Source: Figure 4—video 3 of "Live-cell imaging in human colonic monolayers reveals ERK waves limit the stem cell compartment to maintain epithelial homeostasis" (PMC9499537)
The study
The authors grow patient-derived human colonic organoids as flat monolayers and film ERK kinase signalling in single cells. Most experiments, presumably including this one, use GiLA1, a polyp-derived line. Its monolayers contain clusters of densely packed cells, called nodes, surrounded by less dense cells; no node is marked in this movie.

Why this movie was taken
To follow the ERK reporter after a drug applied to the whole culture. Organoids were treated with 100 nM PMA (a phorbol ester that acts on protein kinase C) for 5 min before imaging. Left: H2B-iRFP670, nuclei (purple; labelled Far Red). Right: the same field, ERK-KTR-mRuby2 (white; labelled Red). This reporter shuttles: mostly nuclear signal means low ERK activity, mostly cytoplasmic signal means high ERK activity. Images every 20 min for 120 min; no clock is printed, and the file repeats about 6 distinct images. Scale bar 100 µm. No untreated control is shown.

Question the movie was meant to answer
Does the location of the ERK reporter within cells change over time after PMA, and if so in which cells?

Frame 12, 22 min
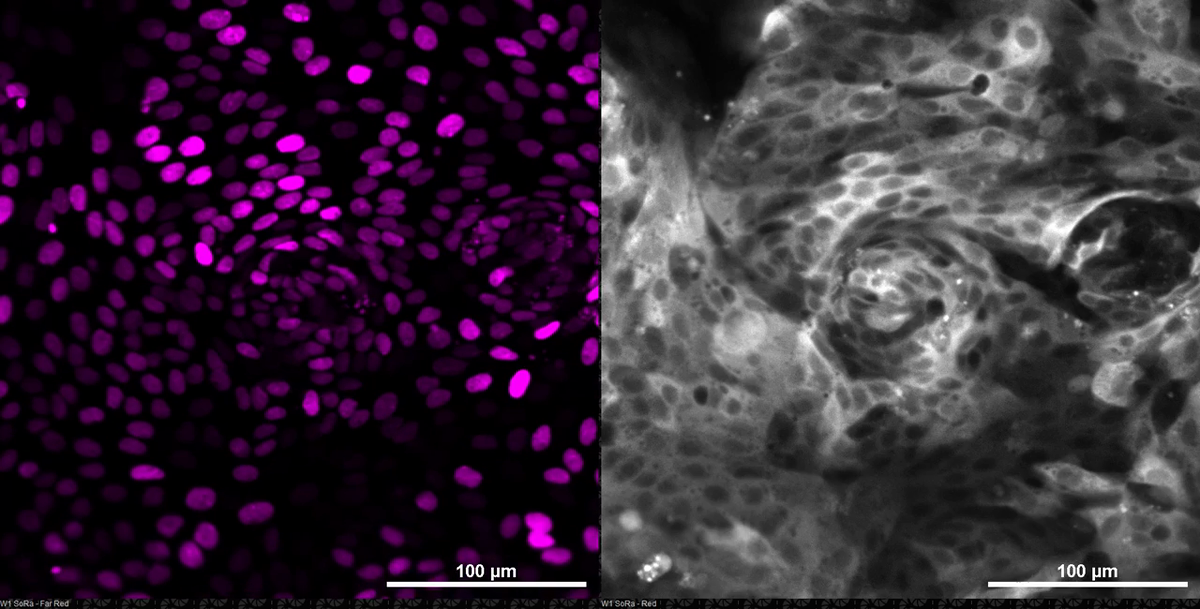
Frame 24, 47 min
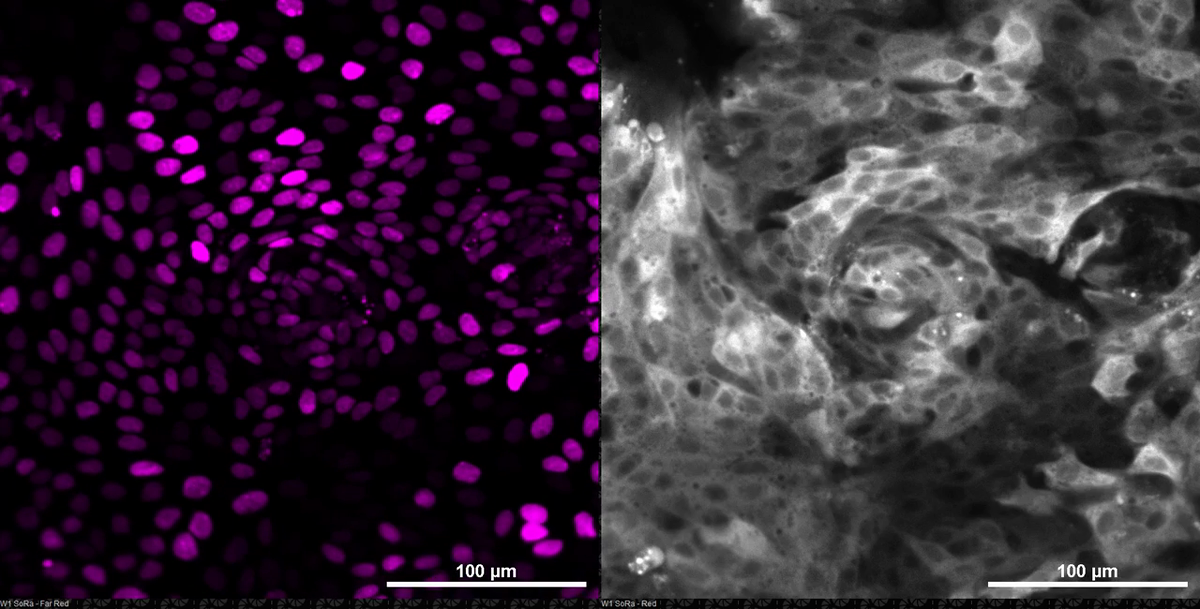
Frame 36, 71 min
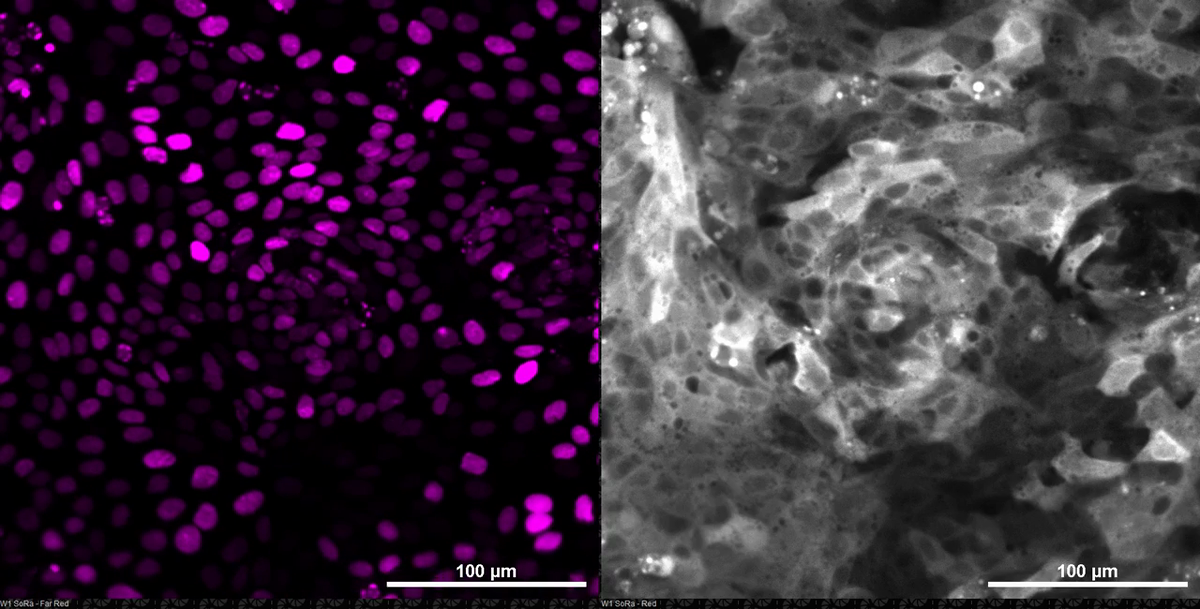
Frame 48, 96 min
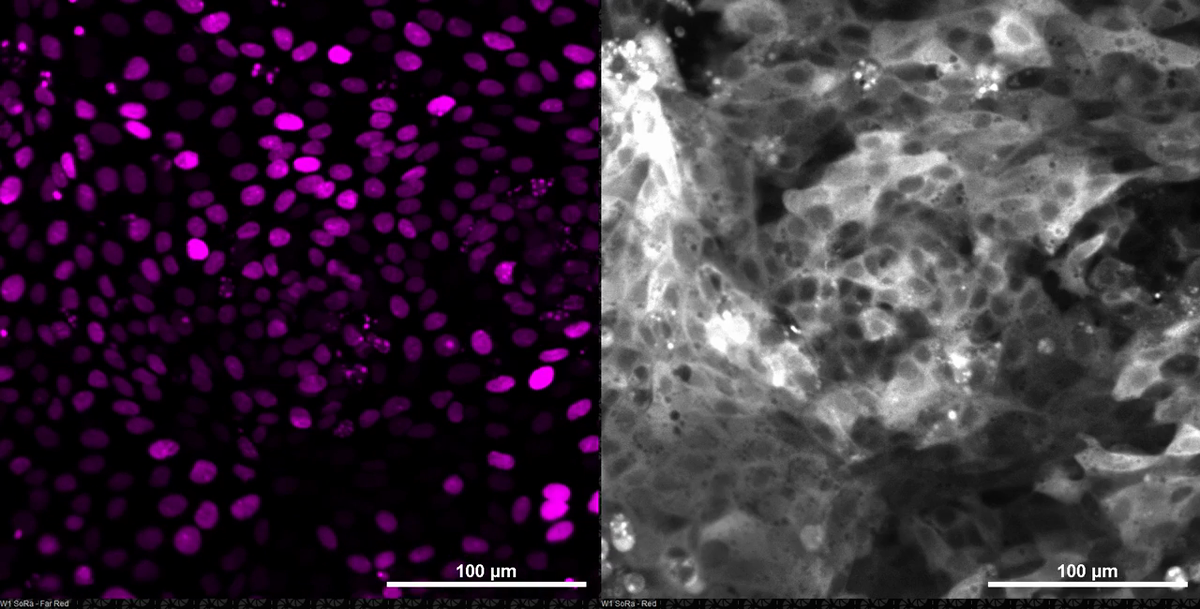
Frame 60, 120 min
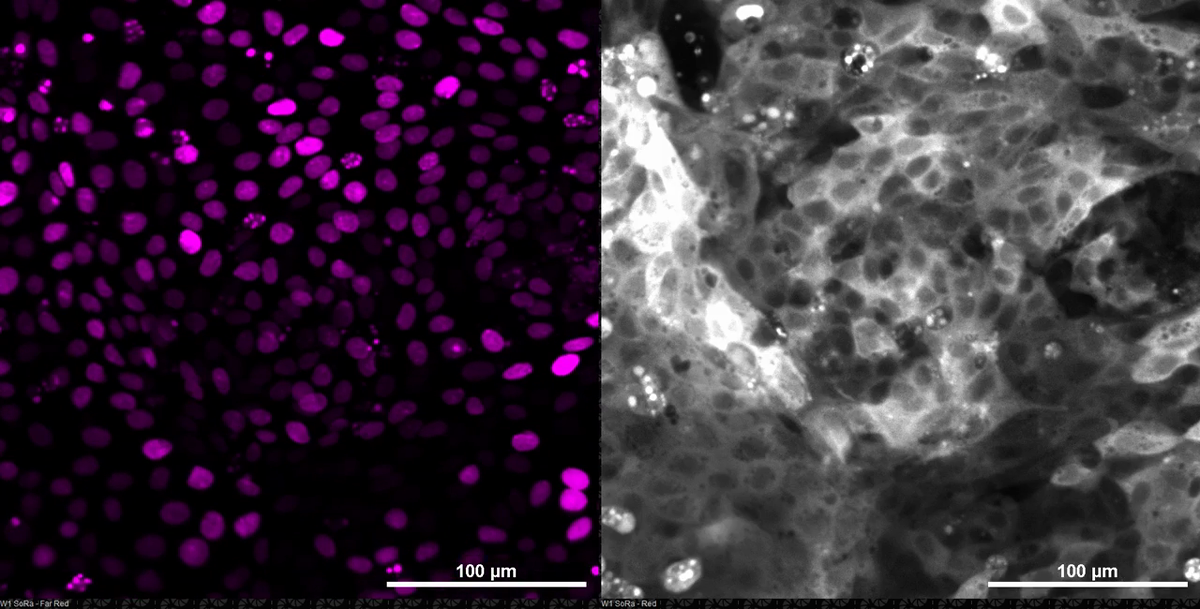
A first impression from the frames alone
The crowded whorl unpacks into an ordinary cobblestone while ERK stays on. Seen: tight concentric layers of elongated nuclei are still present at 47 min, start to shift at 71 min and are gone by 120 min. In the earlier notes nuclear outlines grow from about 50 to 70-75 µm², neighbours move from about 14 to 19 µm apart, and surrounding cells move about 9 µm outward. The cells end at roughly the packing of the rest of the sheet, as if a maintained density difference had been lost. The KTR switched by 22 min, so the change follows ERK activation. Inference: the whorl may be held together by low or locally varied ERK, by contractility or by junctions that PKC relaxes, so uniform signalling would erase it. Cell loss within the whorl could also make room. ERK, direct PKC effects and death cannot be separated here.

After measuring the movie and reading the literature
Drug spreads out a crowded colon-cell whorl
In one filmed whorl of tightly packed human colon cells, the drug PMA switched on the ERK reporter first and the whorl then spread faster and faster until it was almost as loose as its surroundings; the paper already reports that PMA destroys such clusters, and what drives the spreading was not tested.

What drives the change cannot be tested here: there is no PKC or MEK inhibitor, z-stack or matched vehicle movie. What is seen is one well-tracked node, with partial agreement from a second.

The movie contains six distinct images. At first the centre is a whorl of small, elongated nuclei; by the last image it is a loose field of rounder ones. After correcting stage drift, 21 core nuclei were followed throughout. Their median area goes 44, 44, 43, 50, 62, 70 µm², and core nearest-neighbour distance rises from 7.9 to 11.3 µm, while 121 far nuclei keep their size. The core ends near sheet packing but still tighter (six-neighbour distance 15.5 against 17.9 µm). In the second node spacing widens too, but its 12 tracked nuclei do not enlarge significantly.

ERK comes first. The reporter is cytoplasmic in node and non-node cells by the second image, when node expansion is still about zero; it then grows through 3%, 9%, 19% and 29% per interval and extends beyond the node. Neither of two movies without PMA expands: every core step is within 2.4%. Drift, bleaching and ordinary turnover are therefore poor explanations.

The other PMA movie agrees only in part. After a 1 min pulse the node already expands in the first 30 min, so the lag does not repeat. Expansion stalls by 2 h, and a bright compact clump persists for hours before the node disappears. Smooth dispersal within two hours is not a general outcome.

On cause, a PKC effect on adhesion, spreading and migration fits best, as inference. The authors report that KRAS, Wnt removal and pyrvinium also raise ERK but take days to break up nodes, and PMA makes human intestinal cells spread through PKC-betaII. Elsewhere PKC dismantles junctions independently of ERK by raising contractility, and not in colon lines, which cautions against the reader's idea of relaxation. Cell death rises across the field, and nuclear counts fall in the surrounding ring as well as the core, so death may contribute; outward motion argues against it as the main cause.

The central finding is already in the source paper: Figure 4D-G shows PMA-induced node loss and wider spacing, and the Discussion calls it rapid and suspects PKC and migration. What remains is the early time course of one node: useful detail, not a new phenomenon.

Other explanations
1. ERK itself drives unpacking through migration or mechanical feedback (about 23% as main cause). For: ERK precedes movement; the authors propose a PMA-ERK-migration loop. Against: KRAS, Wnt removal and pyrvinium raise ERK but take days, though perhaps less strongly or uniformly. Not testable here.

2. Cell death makes room (about 6% as main cause, plausible contributor). For: fragments triple, and nuclei fall in both core (29 to 24) and surrounding ring (54 to 44), with H2B at 38-60 µm down to 0.63; outflow alone need not thin the ring this much. Against: fragments are spread over the field, and loss from the core should pull neighbours inward, while motion is outward. Deaths inside the whorl were not counted against area gained.

3. Focus or z-shift, with crowded cells in another plane (about 8%). For: core sharpness dips; no z data. Against: the same nuclei enlarge and separate while far nuclei keep their size and sharpness.

4. Spontaneous turnover (about 3%). Against: 0 of 2 movies without PMA expand. These are separate experiments, not matched vehicle controls, with small non-zero strains of their own.

5. Stage drift or encoding: excluded.

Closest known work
PMC9499537 (source, opened in parts): nearest known; same drug, node loss, wider nuclear spacing and the PKC/migration suggestion. Differs: mainly end points up to 24 h, no tracking. Left as new: the early time course in one node.

PMC3569445 (opened, passages): PMA drives spreading and sheet migration of human intestinal T84/Caco2 cells through PKC-betaII. Differs: scratch wounds and sparse cells, no dense nodes.

PMC2685374 (opened, passages): PKC activators disassemble epithelial junctions within hours through ROCK-II and myosin II, insensitive to ERK1/2 blockade. Differs: pancreatic cells; it reports increased contractility and no such disassembly in colon lines.

PMC7892579 (search abstract only, not opened): model of ERK waves driving epithelial migration.

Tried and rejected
Radial displacements before drift correction were misleading and were replaced. One cross-movie script returned nothing and was rerun smaller. In a check the node centre was re-detected in each image and jumped between clusters; its figures are not relied on, but they did not show lasting nuclear enlargement or wider spacing in the pulse movie (core area 59, 68, 66, 57, 54 µm²).

Against the reading: the second node's nuclei did not enlarge significantly; the pulse movie lacked the lag and stalled by 2 h, with weak linking (22 of 36 nuclei in its last step); rounding also occurs in the far sheet; expansion extends beyond the node; ring counts fell rather than rose; untreated strains within 90 µm were small but not zero (-0.029 to 0.012). The Wnt-complete control linked only 26-34 of 36-46 core nuclei. A death-driven account was not fully tested.

